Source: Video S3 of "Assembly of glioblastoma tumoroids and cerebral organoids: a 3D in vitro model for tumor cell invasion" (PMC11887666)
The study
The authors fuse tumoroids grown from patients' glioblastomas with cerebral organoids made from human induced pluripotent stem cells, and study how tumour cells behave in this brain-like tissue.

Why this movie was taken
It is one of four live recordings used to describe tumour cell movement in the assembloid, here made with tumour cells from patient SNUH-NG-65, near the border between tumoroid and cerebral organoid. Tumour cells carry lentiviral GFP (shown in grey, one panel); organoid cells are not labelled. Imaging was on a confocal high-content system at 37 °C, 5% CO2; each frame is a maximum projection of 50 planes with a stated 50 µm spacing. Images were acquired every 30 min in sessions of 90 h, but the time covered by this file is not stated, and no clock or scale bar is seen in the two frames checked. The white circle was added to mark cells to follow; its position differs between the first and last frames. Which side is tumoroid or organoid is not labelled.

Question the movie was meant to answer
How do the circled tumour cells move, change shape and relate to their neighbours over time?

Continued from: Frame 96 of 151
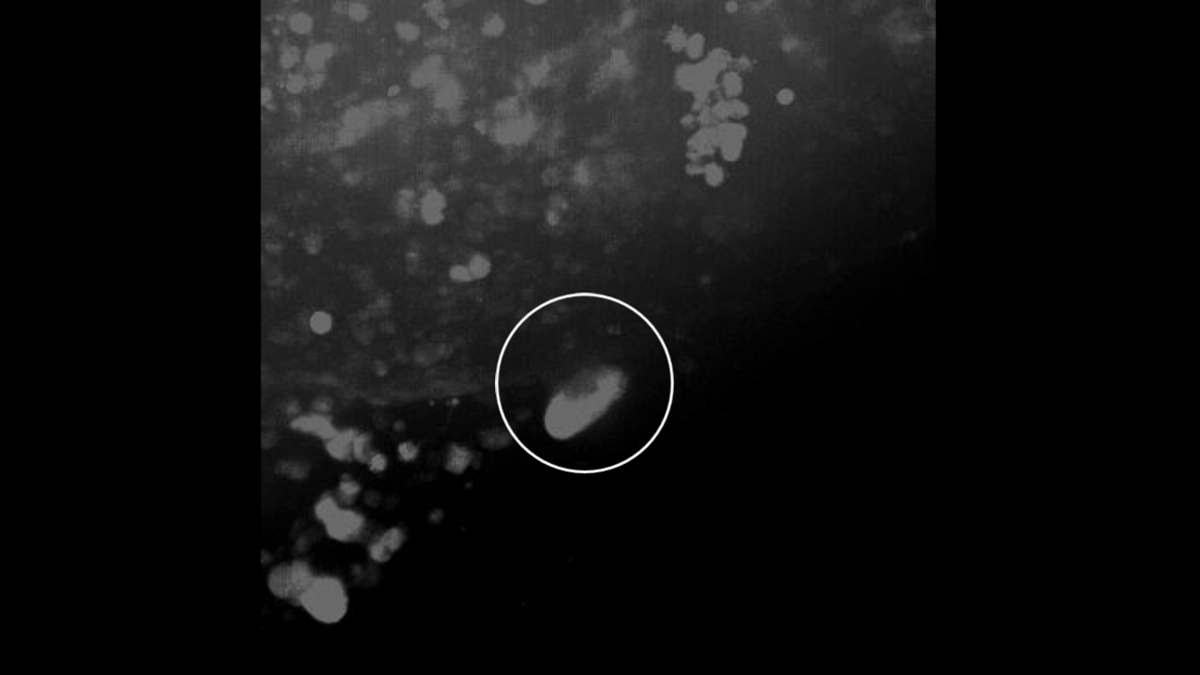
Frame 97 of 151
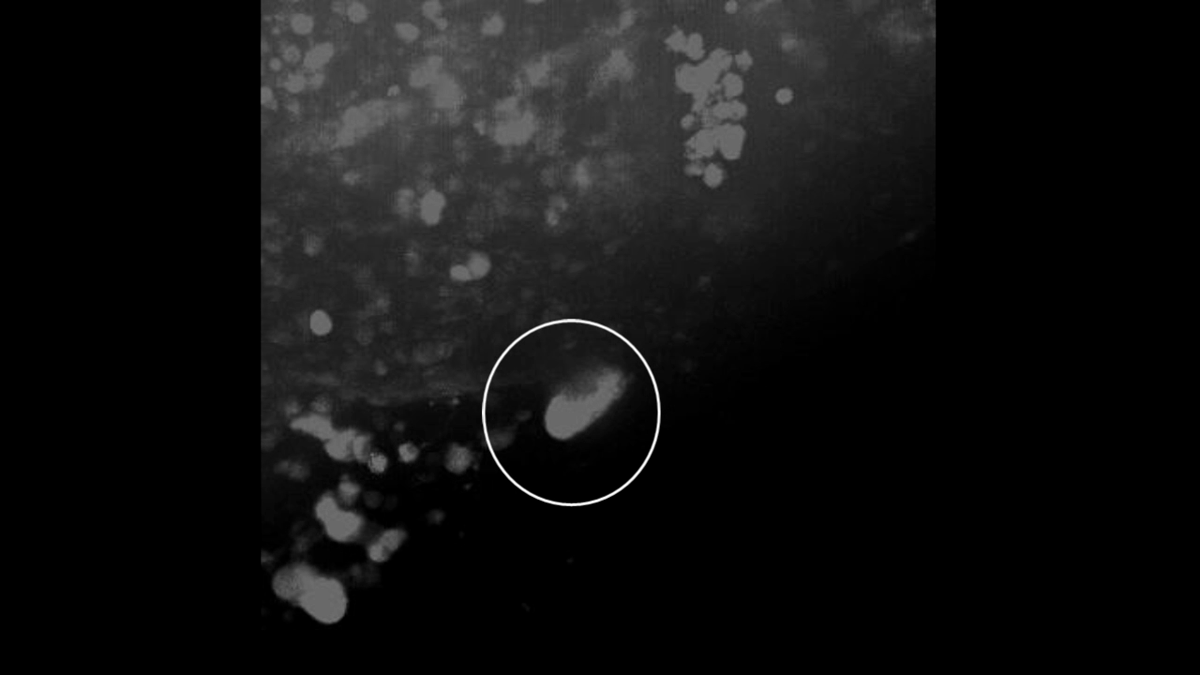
The circled tumour mass stays anchored at the border, so the circle's jump is again only a change of annotation. Its crescent shape, with the dim tissue-facing pocket, is essentially unchanged, so no new contraction or spreading shows in this single step. The circle now also takes in the faint oval beside the former spindle cell. That oval lies very slightly nearer the mass but is dimmer, with a gap still between them. One small step cannot separate a living cell approaching from regathered debris.

Farther out, the round body draws in slightly against the large cell, which fits a loose, changeable attachment. Inside the tissue, the lone cell becomes oval while barely moving. It is therefore deformable, which slightly weakens the case for purely passive carriage, although turning or squeezing by neighbours could also do this. The two touching bodies remain together.

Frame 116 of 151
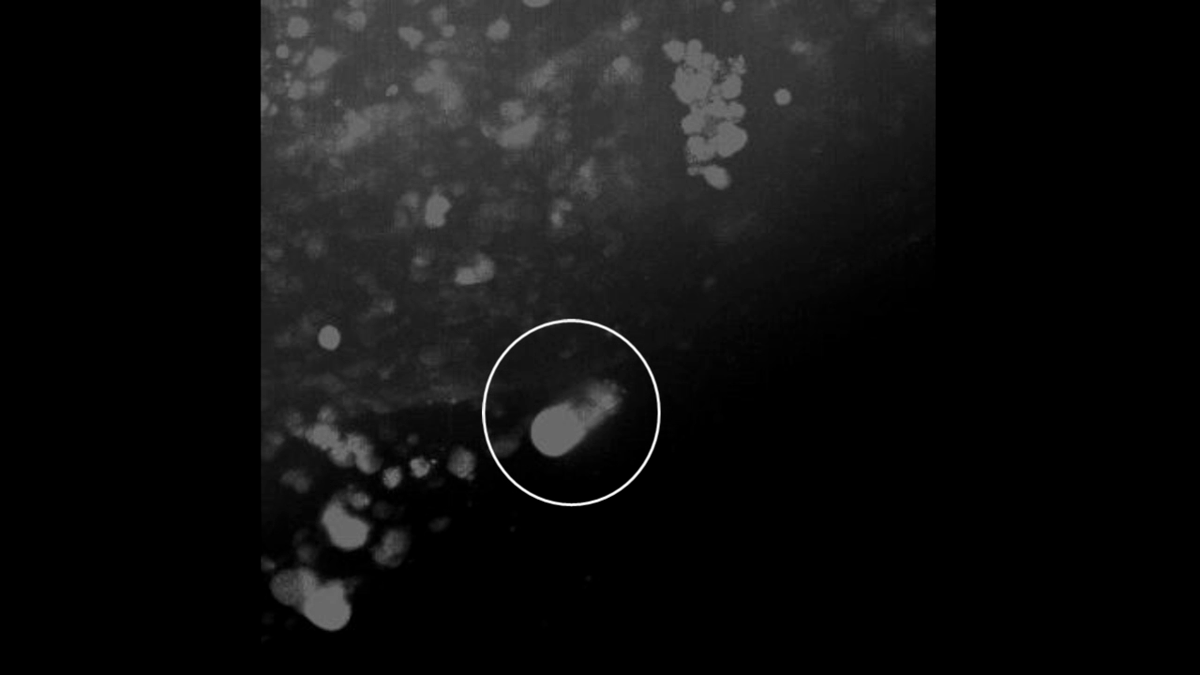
The circled tumour mass redistributes into a rounded body with a trailing, granular tail. It keeps its crescent form until about frame 103, then its far end along the margin thins and dims while the end facing the former spindle cell swells, most clearly between frames 113 and 116. That front moves against the drift of nearby cells and narrows the gap to the faint oval, which barely moves on its own. In other glioma cells, actomyosin contraction at the rear moves the cell body forward after a leading process has extended (PMC5293275). Rear contraction could explain this shift, though no leading process is visible. So could one cell rounding out of a cluster while its neighbour blebs or degenerates. Contact is not shown.

In the outer group, a two-lobed cell becomes notched, then dim and diffuse, through damage or movement in depth. The tapered cell at the tissue edge abruptly turns knobbly, suggesting blebbing. The former spindle cell stays ragged without further collapse.

Inside, the boundary between the two touching bodies blurs, but the notch between them remains, so neither division nor fusion is shown. The chain's lowest cell elongates, and a small cell at its opposite end turns granular, perhaps fragmenting.

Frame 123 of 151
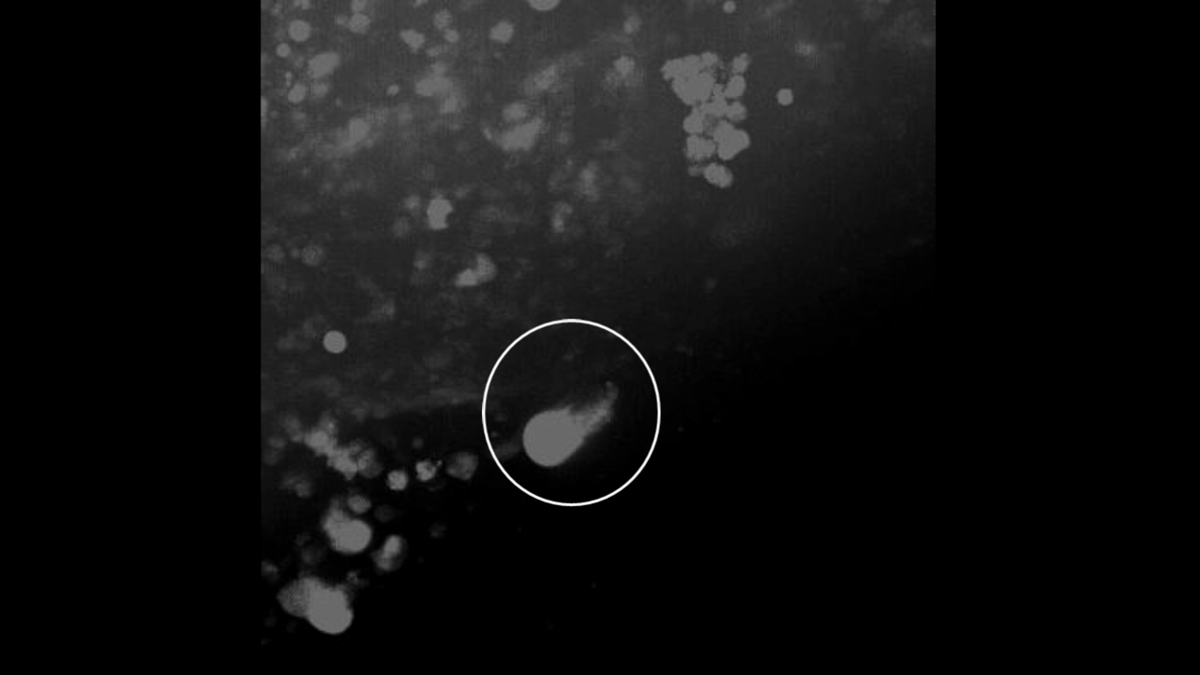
The circled tumour mass keeps moving its bulk along the margin toward the faint oval, as its tail empties. Its rounded front enlarges and advances steadily, opposite to the drift of nearby cells, while the broad granular tail narrows to a tapered strand whose tip draws in only slightly. This strengthens the reading of rear contraction driving cytoplasm forward in one polarised cell, although a second, degenerating cell could still form the tail. No leading process is visible. The front now almost meets the oval, which mostly drifts, but overlap in depth could mimic contact.

In the outer group, the cell that had dimmed regains a bright, compact lobe from frame 117 onward, so a move in depth or reshaping now fits better than irreversible damage. The larger cell beside it concentrates into a round lobe with a dim shoulder.

Inside, the chain's upper cells pack together, and its small granular cell becomes compact again, arguing against the fragmentation suggested earlier. Its lowest cell rounds up, so its elongation was temporary.

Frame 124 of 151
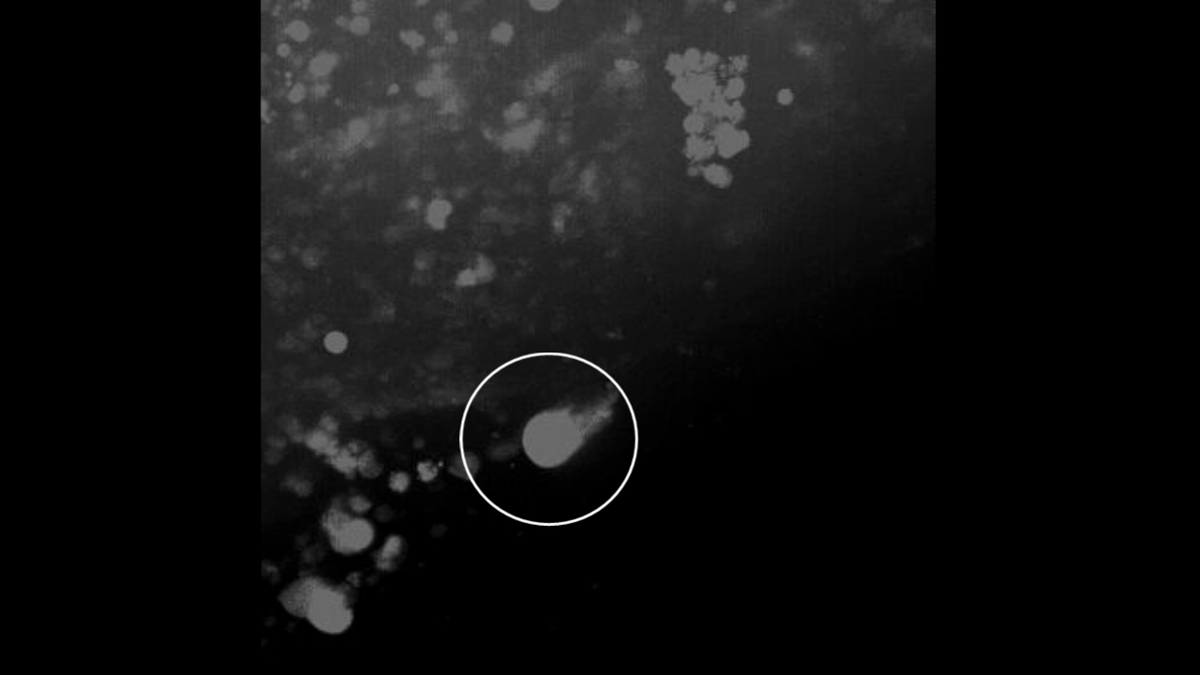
The circled tumour mass holds its position at the border, so the circle's jump is again a change of annotation. Its rounded front has barely advanced, suggesting a pause, although one step is too short to tell. The tail is still changing: its tip dims and its middle turns more granular, which fits either continued withdrawal of cytoplasm or blebbing in a second, failing cell.

The faint oval ahead, which nearly met the front, now shows a narrow dark gap. Any contact was therefore weak or only apparent in projection, and no stable bridge has formed. The former spindle cell, now dim and partly circled, lies beyond the oval and rounds up on the side facing the mass while keeping a dimmer shoulder, probably by cortical contraction or rotation.

Inside the tissue, the chain's small end cell turns granular again, so its compaction was temporary and fragmentation or repeated blebbing remains possible. The two touching bodies keep their notch and differ in brightness, so they look like two cells or lobes lying at different depths, again without evidence of division.

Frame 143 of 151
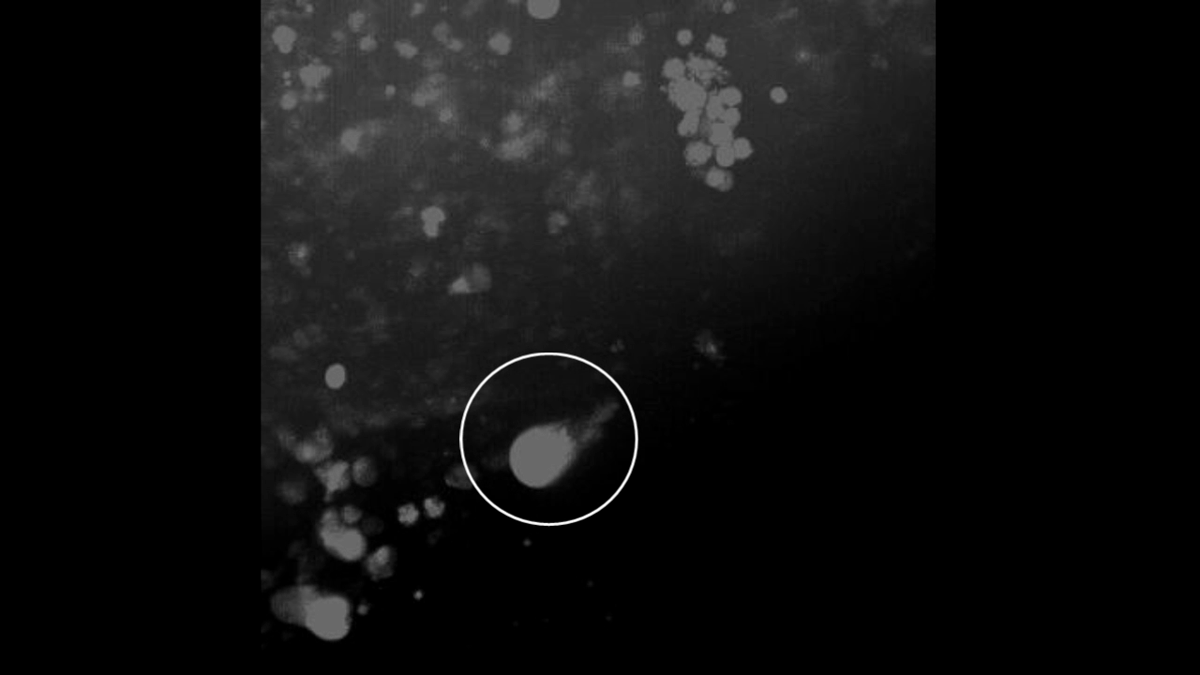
The circled tumour mass keeps gathering its bulk at the front while its tail drains. The body enlarges and gains a blunt, ragged rear by frames 133–137, and the tail becomes a faint beaded strand. Body and tail both move outward, but the body also advances along the margin, narrowing the gap to the dim oval again. Rear contraction still fits; a second cell degenerating behind it is not excluded. With no visible leading process, this is short-range repositioning, not invasion.

In the outer group, two small bodies turn knobbly and move outward together faster than their neighbours, which suggests shared adhesion or flow. The ragged clump resolves into separate cells.

Inside, the lone cell travels well beyond nearby tissue drift and briefly becomes two-lobed at frame 140. Squeezing or blebbing motility now competes with passive carriage. At the chain's upper end, a round body separates by frame 137 and a ragged one stands apart, so cohesion is loosening there. A granular cluster appears abruptly at the margin by frame 137, perhaps debris or a cell shifting depth.

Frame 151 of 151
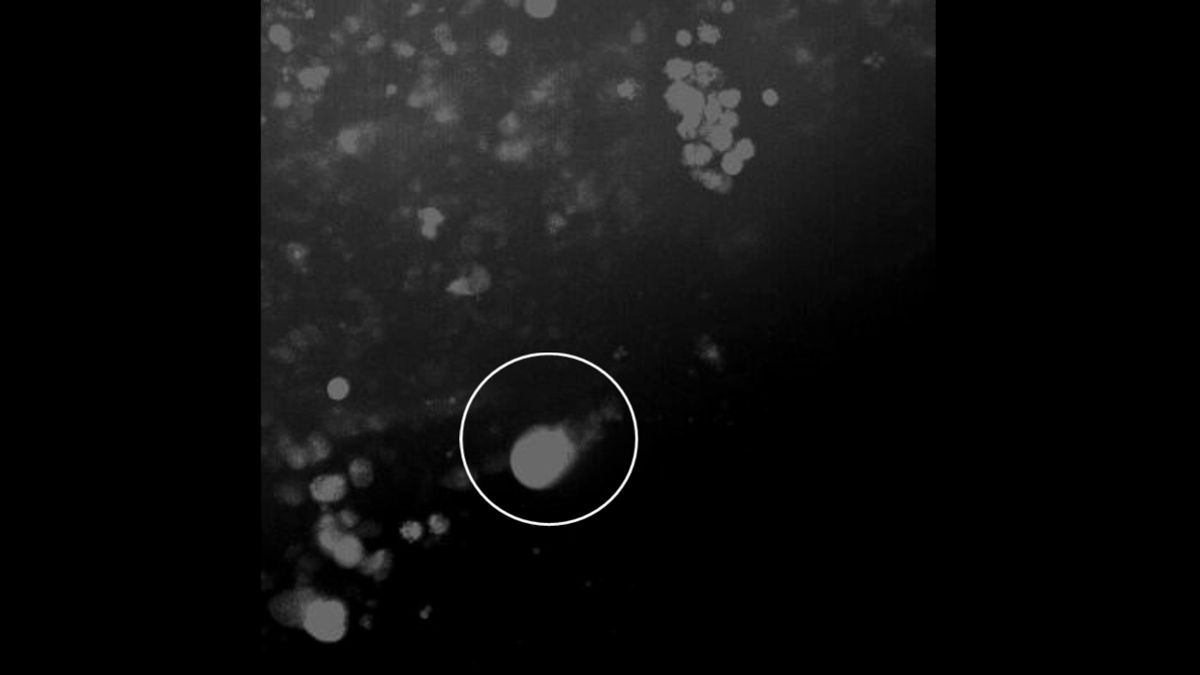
The circled tumour mass has stopped advancing. Its smooth, rounded body barely moves, while its beaded tail fades and breaks up. The dim oval ahead also dims and flattens without lasting contact. Loss of the tail without forward movement weakens the case for rear contraction driving one polarised cell, and makes a second, degenerating cell behind it more plausible.

In the outer group, the two knobbly bodies again move outward together. Nearby small debris shifts a similar distance, so flow or settling now seems likelier than shared crawling. The ragged cell beside them becomes a smoother oval, probably as blebbing subsides.

Inside, the lone cell becomes rounder while continuing toward the margin past nearly stationary neighbours. In the chain, granular upper cells compact, one lower cell slides outward against its neighbour, the lowest dims and spreads, and a separate round cell edges closer.

The movie ends with tumour cells repeatedly reshaping, blebbing and exchanging contacts; the circled mass shows only short repositioning, not sustained invasion.

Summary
GFP-labelled glioblastoma cells at the border of a brain-like tissue repeatedly reshape, bleb and exchange contacts, probably through actomyosin contraction and changing adhesion. If every frame is one 30-min acquisition, the movie spans about 75 h, though this is not stated.

The circled elongated cell lies along the margin at frame 1; its bright outline more than doubles in area between frames 5 and 7, and it pushes out and withdraws rounded lobes until frame 14. Its small neighbour breaks up and regroups, stands apart at frames 32–36, rejoins by frame 39 and is no longer distinct by frame 54. The mass is a crescent from frame 80 to about frame 103. By frame 116 it is a rounded body with a granular tail; by frame 151 the body is round and the tail nearly gone.

Until about frame 80 the mass mostly follows the general drift. Later its body shifts roughly one diameter further, partly because its bulk is redistributed. In the outer group, a spindle cell rounds, blebs, recovers by frame 64 and turns ragged again. Beside it, a thin tumour cell stretched along the margin breaks into beads at frames 70–71. Inside the tissue, two groups of rounded cells join into a chain by about frame 24.

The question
The movie answers partly. The circled cells show contact-rich, short-range repositioning: elongated to bulky (frames 1–7), lobe cycling (8–14), detachment and rejoining (32–54), crescent (80–103), then rounding with a draining tail (116–151). Relations with neighbours are changeable, and contact with the dim oval ahead (123–124) did not last.

No leading process, lasting bridge or sustained invasion is visible in the circled mass. By contrast, in the same study's recording of mesenchymal single-cell invasion, the circled cell starts as a spindle and its marker crosses about half the field. Rear contraction in one cell and degeneration of a second cell both remain possible. Projected depth, clipped bright signal that hides boundaries inside the mass, unlabelled organoid cells, drift and an unmarked tumoroid side prevent firm conclusions about true contact, cell number, the surface used, or whether cells entered the organoid.

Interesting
1. The circled body ends nearly three times as wide as the lone round cell. Most of its size was gained abruptly at frames 5–8, before its small neighbour merged into its outline. This could mean tight aggregation, engulfment, fusion, swelling or a move in depth. Confidence is high for the size, low for the cause. Two-colour tumour cells with nuclear and membrane markers, imaged in finely spaced planes, would distinguish these.

2. A round cell inside the tissue moves toward the margin by nearly three diameters beyond nearby tissue cells between frames 80 and 151, without a visible process. It could use bleb-based motility or be pushed or carried. Confidence is moderate for the movement, low for the mechanism. Inert beads, labelled organoid cells and myosin or ROCK inhibition would help.

3. The inner cluster grows from a few lobes to many separate rounded bodies by frame 151. Part of this is recruitment: a second group advances from deeper in the tissue and joins it by about frame 24. Division, fragmentation, loosening contacts or movement in depth could explain the rest. Confidence is high for the joining, low for the other causes. A nuclear reporter, a caspase dye and lineage tracking would test it.

